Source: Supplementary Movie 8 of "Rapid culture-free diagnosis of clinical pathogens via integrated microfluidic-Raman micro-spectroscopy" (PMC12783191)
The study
The authors build a microfluidic instrument meant to collect microbes from patient samples. Salts are first removed by dialysis; the liquid then flows through a chip whose electrodes, under alternating (AC) voltage, exert dielectrophoretic force on cells. Microbes are later identified by single-cell Raman spectroscopy.

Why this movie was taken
It is one of a series testing different species on the chip. Here the cells are Staphylococcus capitis, a Gram-positive clinical isolate, stained with the red fluorescent dye BactoView Live Red and suspended in deionised water at about 5000 CFU/mL. Single grey fluorescence view of the interdigitated electrode (IDT) array, whose electrodes are 20 µm wide; the frames do not label which stripes are electrodes. Flow 200 µL/min by the Methods (the caption prints mL/min); direction not stated. AC voltage (40 V; 100 kHz in the described setup) is applied at 5 s and switched off at 125 s. Printed clock runs from 1 to 130 s, 130 frames, about 1 s apart. No scale bar.

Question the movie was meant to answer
How do the stained cells behave over the electrode array before, during and after the AC voltage is applied?

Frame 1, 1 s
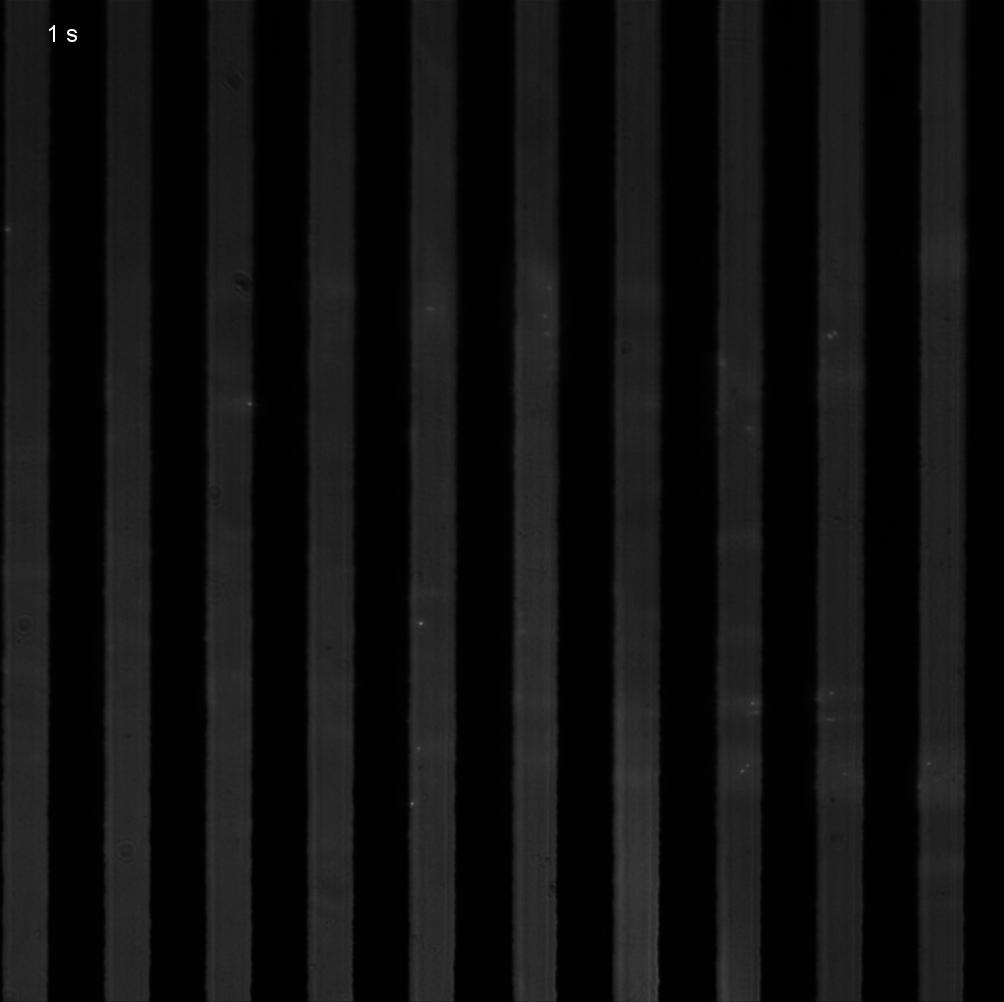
Staphylococcus capitis cells, Gram-positive cocci roughly 1 µm across that often stay in pairs or clusters, are being carried in deionised water over an array of interdigitated electrodes. Each coccus has a thick, ion-rich peptidoglycan wall around an insulating membrane and a salty cytoplasm. In such ion-poor water, an AC field near 100 kHz should polarise the cell more than the medium, so the cell should be pulled toward the strongest field, usually at electrode edges (positive dielectrophoresis); models of the related S. aureus in deionised water predict this attraction from about 10 kHz to 60 MHz [PMC9048846]. These cells do not swim, so only flow, settling, adhesion or this force can place them. The experiment asks whether the force can overcome drag and hold cells, and whether they leave once it stops.

The voltage is still off, and the cells show no ordered capture: a few sparse BactoView-stained points, some in close pairs, lie both within the grey stripes and near their borders. Some may already be stuck to the surface, but one frame cannot separate these from passing cells. Faint glows spanning stripes look more like uneven background than cells, though out-of-focus or fast-moving cells could look similar. Nearly all visible points lie on grey stripes; if the dark stripes are opaque metal, they could hide cells there, so this distribution does not yet show preference.

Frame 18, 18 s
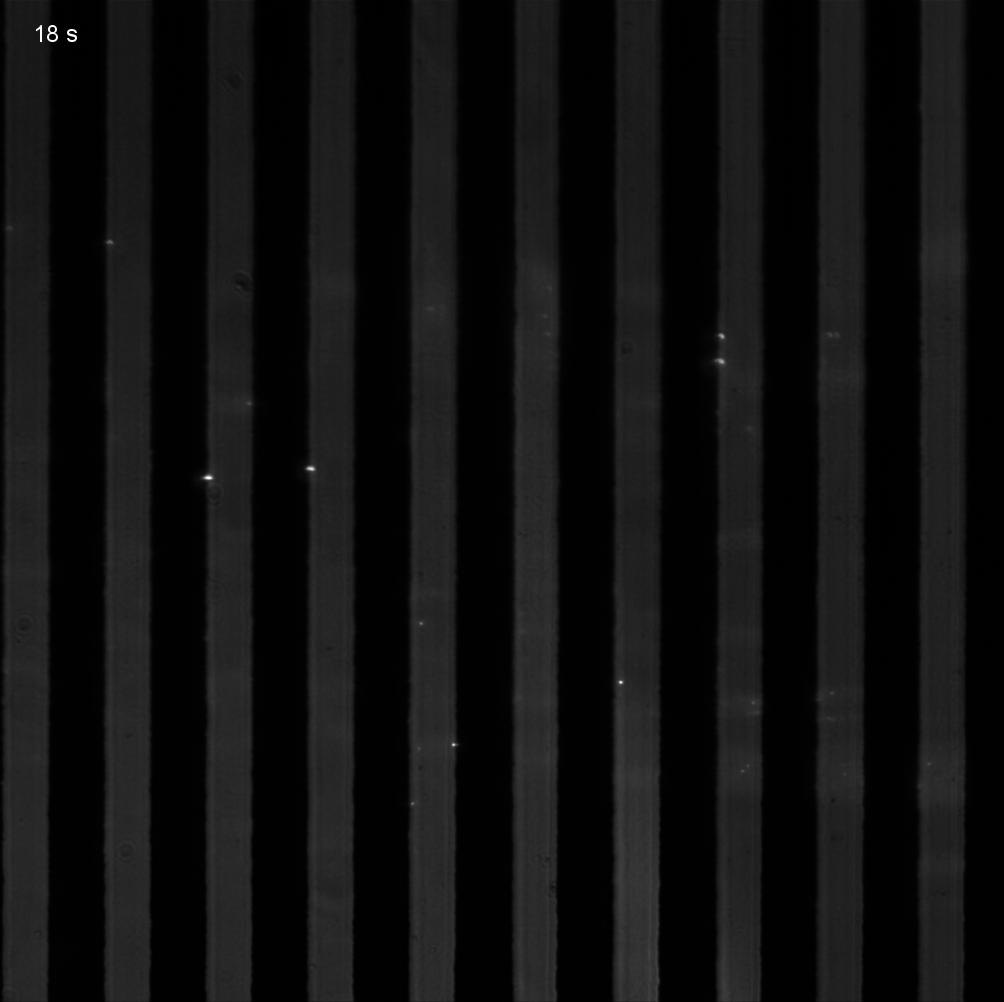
The S. capitis cells are now being caught at the stripe borders, as expected if positive dielectrophoresis draws them to the strong field at electrode edges and holds them against drag. No new cell had stopped by 7 s, two seconds after voltage-on; the first was held by 9 s, four more by 12 s and two more by 15 s. All seven remain at 18 s. The lag and one-by-one build-up probably reflect how rarely cells arrive in so dilute a suspension, not a slow cell response.

Six of the seven sit at or just inside the same side of their stripes, perhaps the edge they meet first, but the number is small and flow direction unknown. Holding does not mean rigid fixation: between 14 and 16 s the first-caught cell or cluster slips about a micrometre along its border and settles there, and another shifts about two micrometres inward from its border. Each has probably moved to a nearby stable spot, or rolled or lost a loosely attached neighbour.

The original points have not moved, so most were already adhered; their fading suggests bleaching. The faint glows also stay put, so they are background rather than passing cells.

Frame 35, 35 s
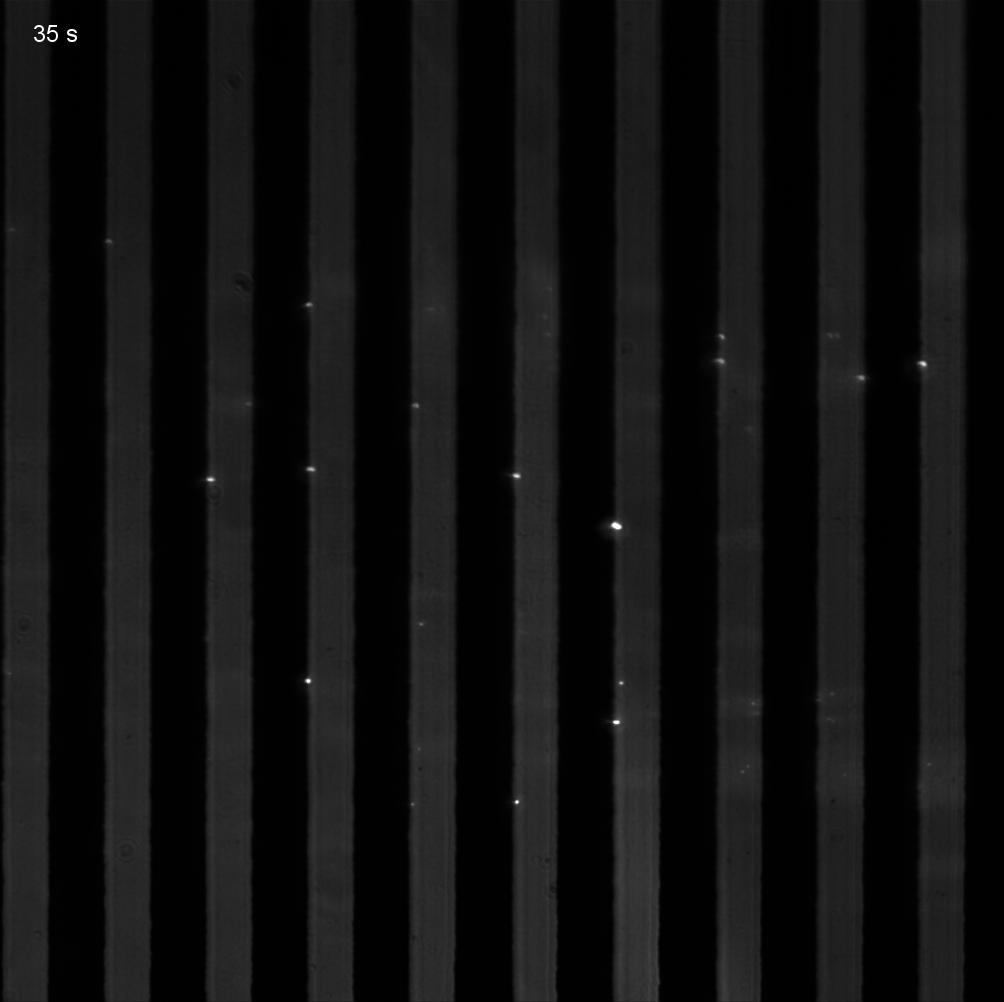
The field keeps adding S. capitis cells to the array faster than they escape, but its hold is not permanent. Nine more bright cells or clusters have been caught one or a few at a time, as a dilute supply would predict, while six of the earlier seven remain. The lost cell, the only one on the opposite border, had gone by 21 s, and a faint cell held at 21 and 24 s was gone by 27 s, so drag can probably still win where the trap is weak.

Eight of the nine newcomers lie on the preferred border. One cell seen on the opposite border at 29 and 32 s is replaced by 35 s by a similar cell directly across the grey stripe, perhaps the same cell carried over. If so, flow runs toward the preferred border, making it the far side of the grey stripe, and the "edge met first" would be that of the next dark stripe, possibly the metal.

The brightest arrival, by 32 s, is probably a cluster; polarisation force grows with volume, faster than drag, which should favour its retention.

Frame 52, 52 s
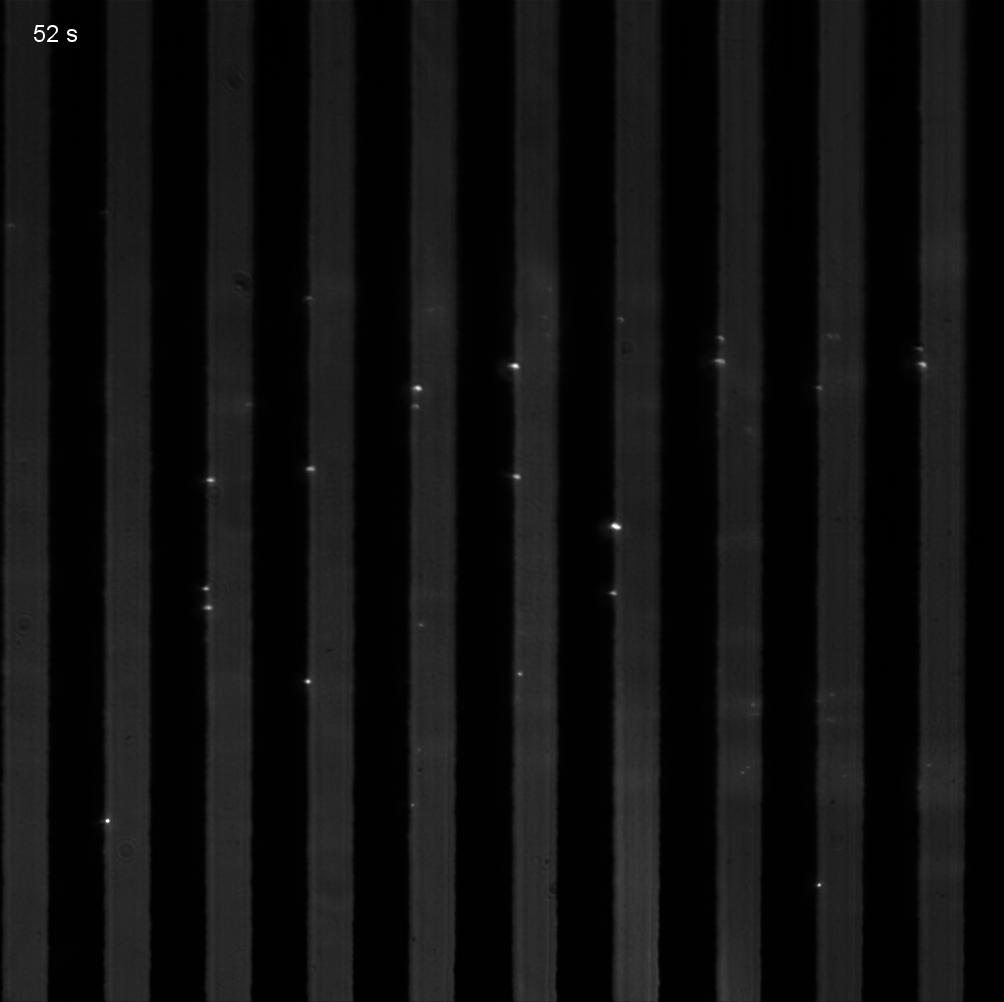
The field continues to capture S. capitis faster than drag strips cells away, yet each trapped cell remains in a balance of forces. About ten cells or clusters have joined since 35 s, all at the preferred border. At least three earlier ones leave their places: one by 38 s, another that shifted along the border by 41 s and vanished by 43 s, and a third between 47 and 48 s. The second one's shift suggests the field gradient resists movement off the edge better than movement along it.

Some of these escapes seem to end in recapture. The cell on the opposite border at 38 s is gone at 39 s, when a similar cell appears almost directly across the grey stripe. The third loss coincides with a cell of similar brightness appearing at nearly the same level on the same border of the next grey stripe, one whole electrode period away. Both go the same way as the earlier apparent crossing, which strengthens the case for flow toward the preferred border, although no cell is seen in transit.

On one stripe, a bright spot caught by 43 s gives way by 52 s to two dimmer ones flanking its position. A cluster may have split, or a newcomer displaced the resident; cells polarised side by side repel, which could help keep them apart.

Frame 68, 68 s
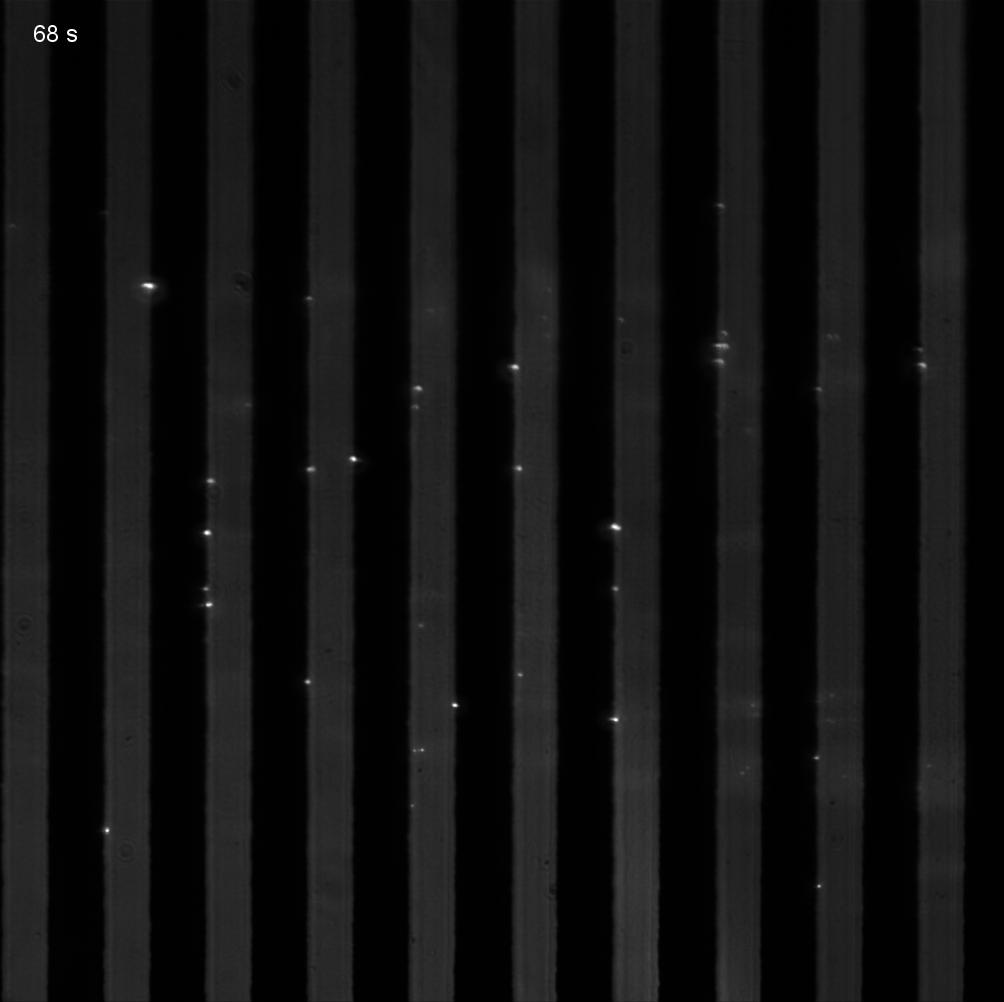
The field is still gaining S. capitis cells: about nine new cells or clusters are held at 68 s, four of them seen only in this frame. Three of the nine sit on the opposite border, so holding is not confined to one side. The brightest, probably a cluster, has held there since 62 s, consistent with a larger body feeling a stronger pull relative to drag.

Exchange goes on beneath this gain. Two earlier captures are lost, one by 56 s and one held since 25 s between 60 and 61 s, and within about three seconds a new cell is caught almost where each had been, so a good trapping site can be reused. A bright arrival at 55 s was lost by 57 s.

Another cell on the opposite border at 57 s is replaced by 60 s by one directly across the grey stripe, and that is gone by 62 s. A bright cell on a preferred border at 67 s is missing at 68 s, when a similar one appears across the dark stripe on the next grey stripe. Both again fit flow toward the preferred border, perhaps with cells slipping from edge to edge.

Two captured groups now include points paired across the border. Polarised cells attract end to end along field lines, so these may be short chains, though divided pairs rotated by the field could look the same. Many long-held cells dim without moving, probably from bleaching.

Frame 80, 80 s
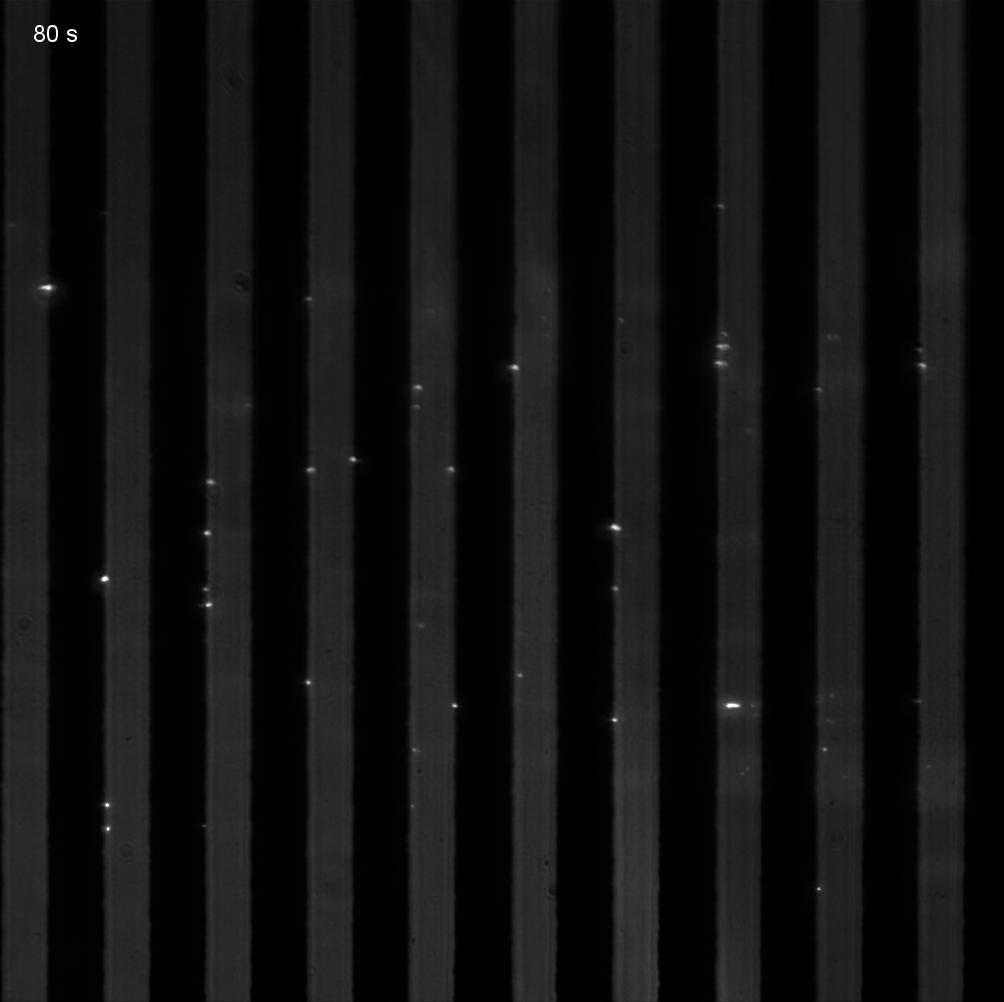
The field still holds most *S. capitis* cells, but some escape one edge only to be caught at another. Between 76 and 77 s, the bright probable cluster leaves its opposite-border trap and reappears at almost the same level on the next grey stripe's opposite border. In the same second a cell vanishes from a preferred border and a similar one appears directly across the dark stripe; at 77 s it is dim at both places, as one cell moving during the exposure would be. Both hops point the same way as the earlier ones, supporting flow toward the preferred border. Their close timing could reflect a brief drag surge, or chance. The large body's release shows that size does not guarantee retention.

Three bright newcomers have been caught: two on preferred borders and one inside a stripe. At 75 s that last one shows both near the opposite border and deeper in the stripe; by 76 s only the inner, brighter body remains. It probably touched the edge and was then drawn or carried inward, to rest beside a point present before voltage-on, though two separate arrivals could look similar. Its crosswise elongation suggests a cluster or short chain aligned by the field. One pair spanning a border has lost a visible partner, perhaps a weakly attached chain member. Another cell is displaced slightly inward from its border by 74 s, or has been replaced.

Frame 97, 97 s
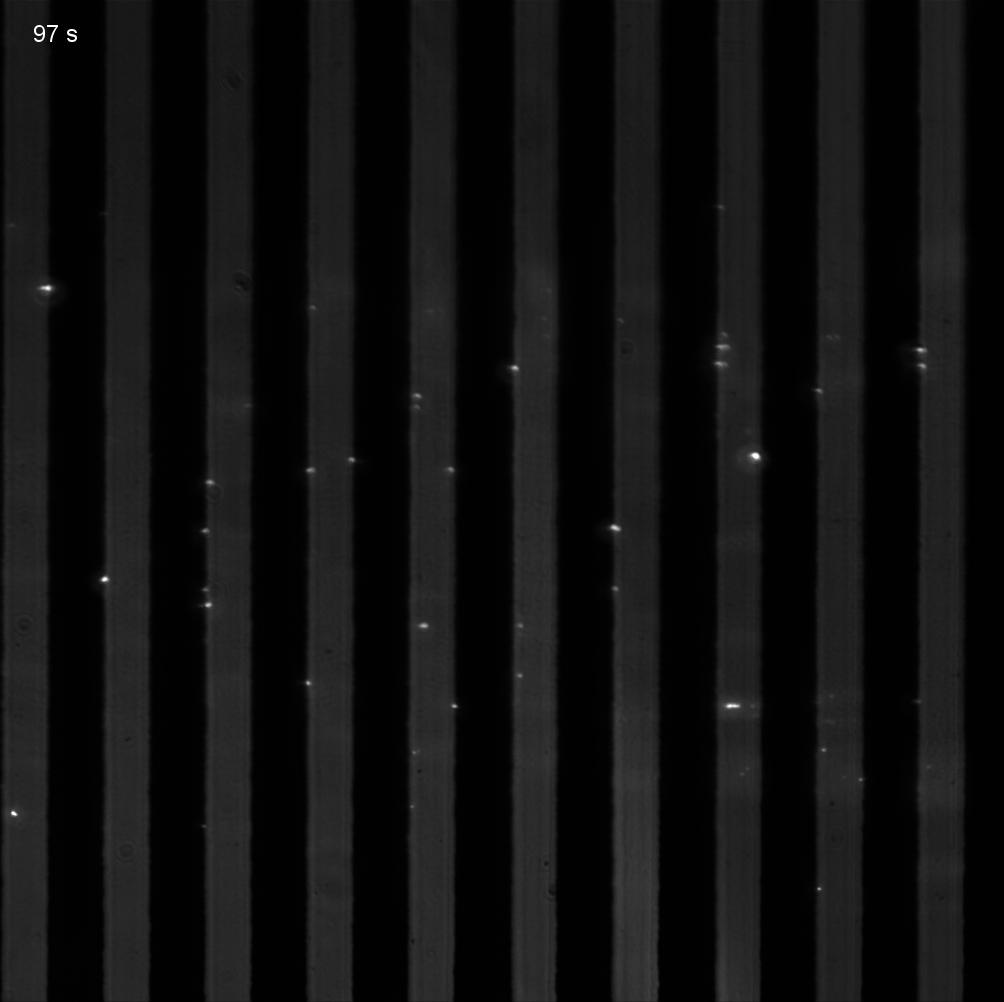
Capture of S. capitis now barely outpaces escape. By 97 s the field has gained about five cells or clusters and lost at least three from preferred borders, and new captures come less than half as often as between 35 and 68 s. Long stretches of edge remain empty, so full traps are an unlikely reason; a thinner or patchy supply of arriving cells probably explains it better.

One gain may be a recapture. Of two neighbours on one preferred border, the first is gone by 86 s. The second leaves between 95 and 96 s, as a similar cell appears on the next grey stripe at nearly the same level. No transit is seen, but the direction again fits flow toward the preferred border.

The brightest newcomer, probably a cluster, is held by 94 s on an opposite border, as is a fainter cell by 91 s.

Two captured cells shift along their edges late on, one toward its neighbour, so lateral holding stays weak. At 97 s a faint point that was there before voltage-on turns brighter and elongated crosswise, while a dim spot shows, in this frame only so far, at the same level on the next stripe upstream by the inferred flow. One cell may have paused at that edge and moved on within the exposure to join the point end to end along the field, though two cells could look the same.

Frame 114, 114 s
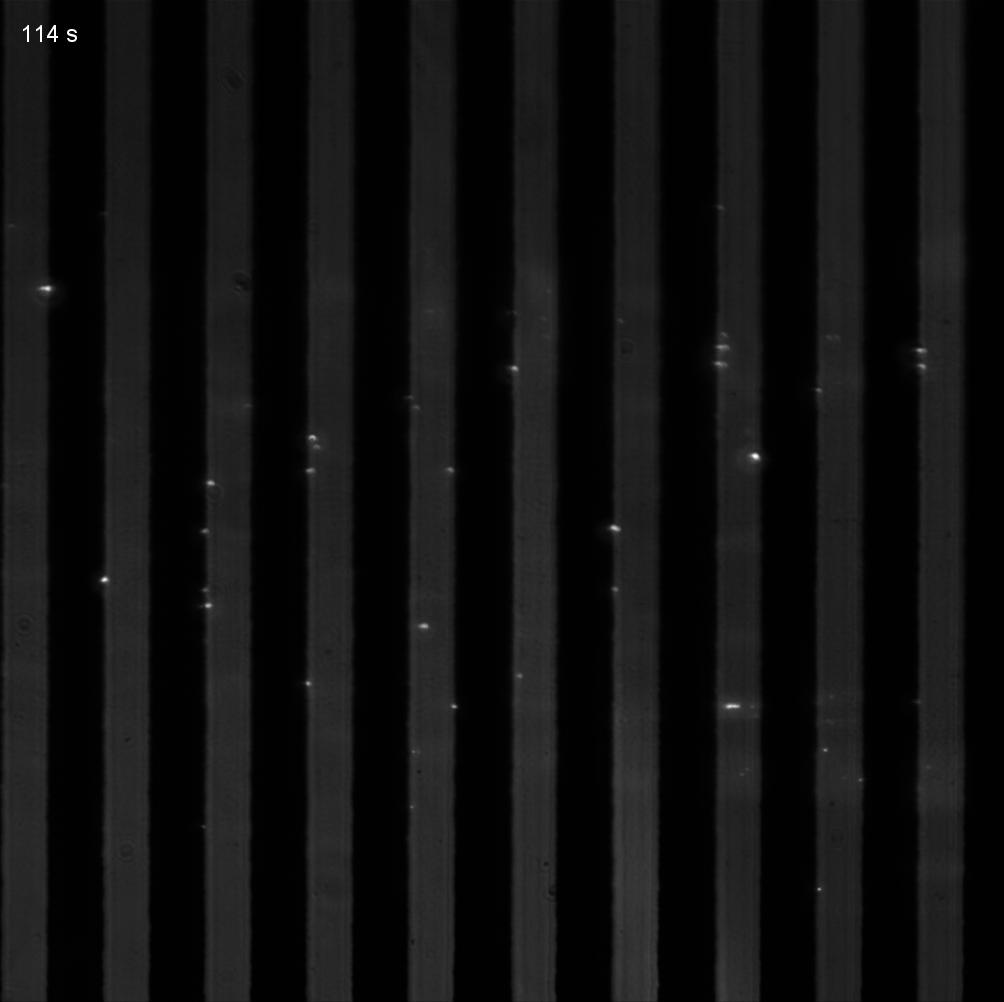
Escape now matches or slightly exceeds capture, so the array is near a balance between arrival and loss rather than still filling; about 36 *S. capitis* cells or clusters are held, much as at 80 s. New captures are few, which probably matters more than any weakening of the traps. With the voltage still on, most cells keep their places, but at least two are lost from preferred borders: the bright cell or cluster on the outermost stripe by 102 s, and a faint one soon after. If flow runs as inferred, that bright body would leave the view. The dim spot seen at 97 s on a preferred border is gone by 98 s, while the elongated body level with it on the next stripe brightens further and stays, supporting the idea that this cell moved on and joined it.

A faint newcomer held from 100 s rocks back and forth along its edge, slides farther by 105 s and is gone by 106 s, probably a weakly trapped cell slipping before release. An opposite-border cell disappears between 105 and 106 s as a similar one appears across the same grey stripe, slightly offset along it: another unseen but consistent crossing. By 114 s a brighter cell is held beside it, perhaps drawn in by the local field. In an older pair, one member is replaced by a dimmer spot farther outward, through displacement or exchange.

